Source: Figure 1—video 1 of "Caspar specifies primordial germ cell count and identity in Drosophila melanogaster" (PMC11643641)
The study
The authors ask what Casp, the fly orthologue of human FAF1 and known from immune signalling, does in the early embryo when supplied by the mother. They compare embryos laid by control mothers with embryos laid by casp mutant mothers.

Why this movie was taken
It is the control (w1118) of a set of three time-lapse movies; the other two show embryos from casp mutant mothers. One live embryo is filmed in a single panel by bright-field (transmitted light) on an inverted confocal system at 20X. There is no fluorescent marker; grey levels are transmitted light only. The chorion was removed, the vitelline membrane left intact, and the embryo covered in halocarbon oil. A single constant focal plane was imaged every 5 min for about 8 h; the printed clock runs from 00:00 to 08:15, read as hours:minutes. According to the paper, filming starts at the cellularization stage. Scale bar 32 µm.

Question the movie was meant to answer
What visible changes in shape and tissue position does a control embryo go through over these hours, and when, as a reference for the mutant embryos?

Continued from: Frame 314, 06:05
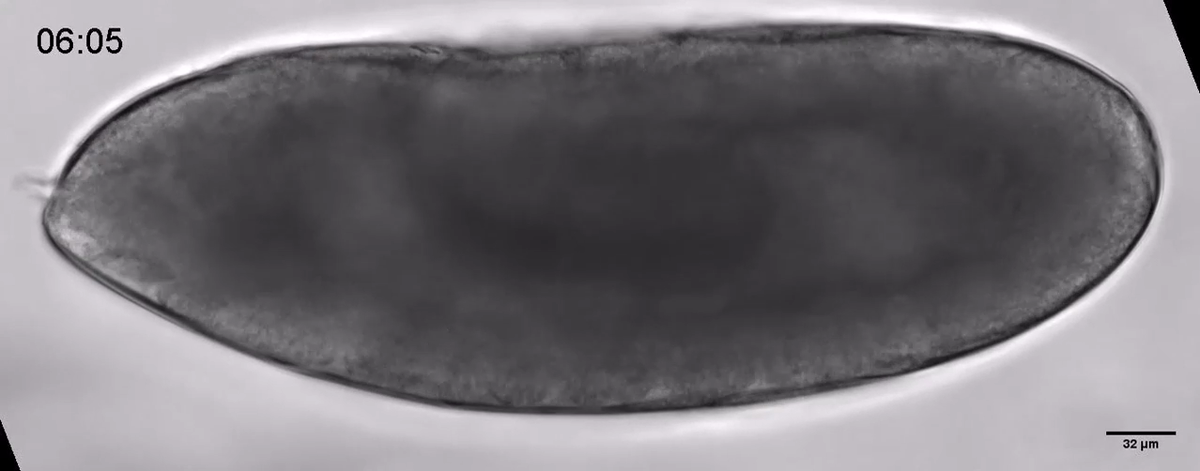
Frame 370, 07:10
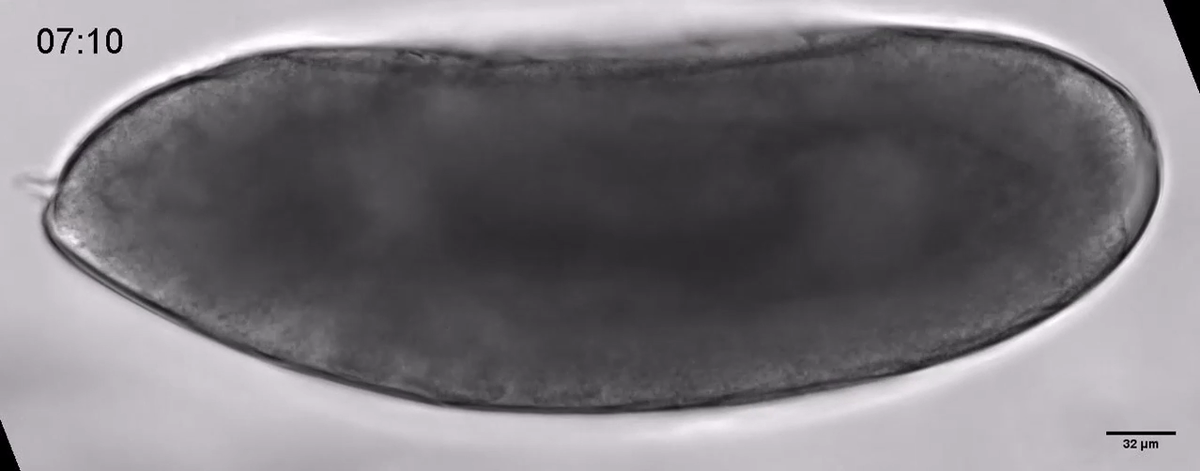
The control embryo is probably starting germband retraction, the first reversal of the movement that carried the tail forward. Dorsal tissue that had stayed still now moves back along the trunk by about 10–15 µm, beginning near 06:35 and speeding up to roughly 0.5 µm/min. The dorsal hollow spreads back to span about 200 µm, and between 06:35 and 06:45 its grainy, notched surface gives way to a smooth, thin outline. This could be the amnioserosa spreading over the yolk as the germband withdraws, or a smoother germband surface; cell shapes are not resolved. Inside, the front of the posterior pale mass, probably gut, shifts back by about 15 µm, mostly after 06:45. The pale tissue under the head cleft dims, ends its headward drift and begins to move back.

A gap opens at the posterior pole by about 06:35 and grows, as tissue there draws forward from the vitelline membrane. Dorsal tissue moves the opposite way, so simple shrinkage or sliding of the whole embryo does not explain it. In other studies, retraction needs germband cells to change shape and the amnioserosa to adhere to and pull on it, with Hindsight (Pebbled) and EGFR signalling required, and aligned, elongated amnioserosa cells help it [PMC11234378]. The germband tip itself cannot be followed. No regular segmental grooves are clear.

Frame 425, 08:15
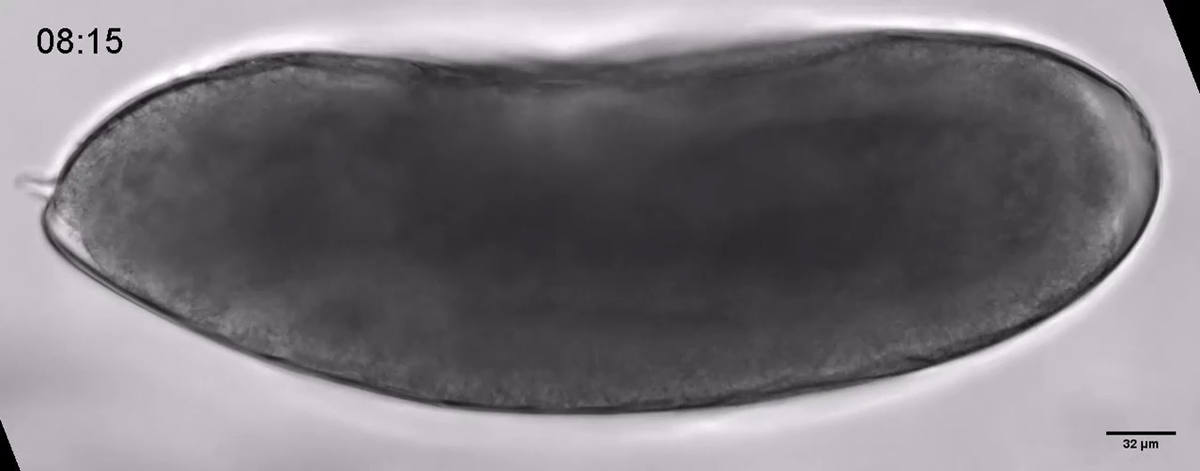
The germband is retracting, and the movement accelerates through this interval. Dorsal tissue moves back by about 30 µm mid-trunk and 60 µm nearer the posterior, where its speed rises from roughly 0.6 to 1.5 µm/min. A pale patch just under the dorsal surface, probably the germband tip with hindgut tissue, also shifts back by 50–55 µm, with more than half of that after 07:50. A clearer window in yolk under thin amnioserosa could look similar, and cell shapes remain unresolved. The front of the posterior pale mass, probably gut, moves back about 40 µm as it dims, so internal tissue travels with the germband. The small folds behind the head stay put, so the whole embryo is not sliding.

The sunken, thin dorsal surface lengthens from about 220 to 265 µm, where amnioserosa would be expected to cover the yolk. The tissue draws further from the vitelline membrane at the posterior pole, and a space at the anterior ventral tip widens and is clear by 07:45, so the embryo is rounding up within its envelope.

Retraction appears incomplete at the end, and no regular segmental grooves or dorsal closure are visible. As a control reference, gastrulation begins near 00:55–01:00 and probable retraction near 06:35–06:40.

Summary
The embryo first builds an epithelium around its yolk, then folds, lengthens and partly shortens it. From 00:00 to about 00:55, furrows advance between the peripheral nuclei, slowly at first (about 0.2 µm/min) and then at roughly 0.9 µm/min, and form cells about 35 µm tall. Actomyosin is known to close their bases, which is not resolved here.

Gastrulation begins at 00:55–01:00, when the probable cephalic furrow indents the sheet and the posterior midgut plate tilts dorsally. From 01:05 the extending germband carries the midgut pocket forward at up to about 5–6 µm/min. In other studies, cell intercalation and midgut pulling drive this [PMC4636290]. Germband tissue still moves forward by roughly 65–95 µm between 01:20 and 02:00, converging on the closing pocket, and by another 45 µm by 02:50, when its tip nears the head.

The germband is almost still from about 03:55 to 06:35 while local remodelling continues, including a probable stomodeal cleft clear at 05:00 and deeper by 06:05. From about 06:35 dorsal tissue reverses direction and retraction probably begins: it accelerates to about 1.5 µm/min near the posterior, while the dorsal surface sinks and smooths. Retraction looks incomplete at 08:15.

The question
This movie answers the question partly. Early changes are clear: cell formation (00:00–00:55), gastrulation onset (00:55–01:00), and germband extension (from 01:05, fastest before 01:20, nearly stopped by 03:55). Later stages are less certain. The probable stomodeum (04:15–06:05) and dorsal hollow (05:20 onward) rest on outlines. Retraction (about 06:35–08:15) is supported by backward movement of dorsal tissue and internal masses, although the germband tip is not followed reliably.

Ventral furrow formation, pole-cell movement into the gut, and regular segmental grooves are not resolved in this single plane. One embryo gives a sequence but no range of normal timing, and the mutants are not shown, so nothing here establishes what Casp does.

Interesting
1. Ventral cells lose much of their fine striping between about 01:00 and 01:45, partly regain it in places, and dip again near 03:45–04:00 before a partial recovery around 05:00. A later decline is gradual and uneven. This may reflect successive divisions after cycle 14, with neuroblast delamination or focus an alternative. Confidence is low, because the later changes are small. Histone-RFP with a membrane marker would show whether mitoses coincide; *string* mutants should abolish the division-linked changes.

2. The mid-dorsal fold is hinted at by 01:00, before the midgut pocket travels, is deep by 01:10 with a shallower dip about 45 µm ahead of it, and fades by 01:30. Position and timing fit the two dorsal folds known to be set by anterior–posterior patterning and to start just before germband extension [PMC4636290], so pure buckling is less likely, though compression could deepen or shift it. That it forms and disappears is fairly certain; the cause is not. Blocking midgut advance, for example in *torso-like* mutants, while imaging junctions and myosin would separate these.

3. At 00:45–00:50 a dark rim lies outside a smooth line in the yolk that is continuous with the furrow front, suggesting that newly formed cells enclose lipid-rich cytoplasm. Confidence is moderate, since out-of-focus yolk could look similar. Labelling lipid droplets and membranes, then imaging *halo* or *klar* mutants with altered droplet transport, would test it.

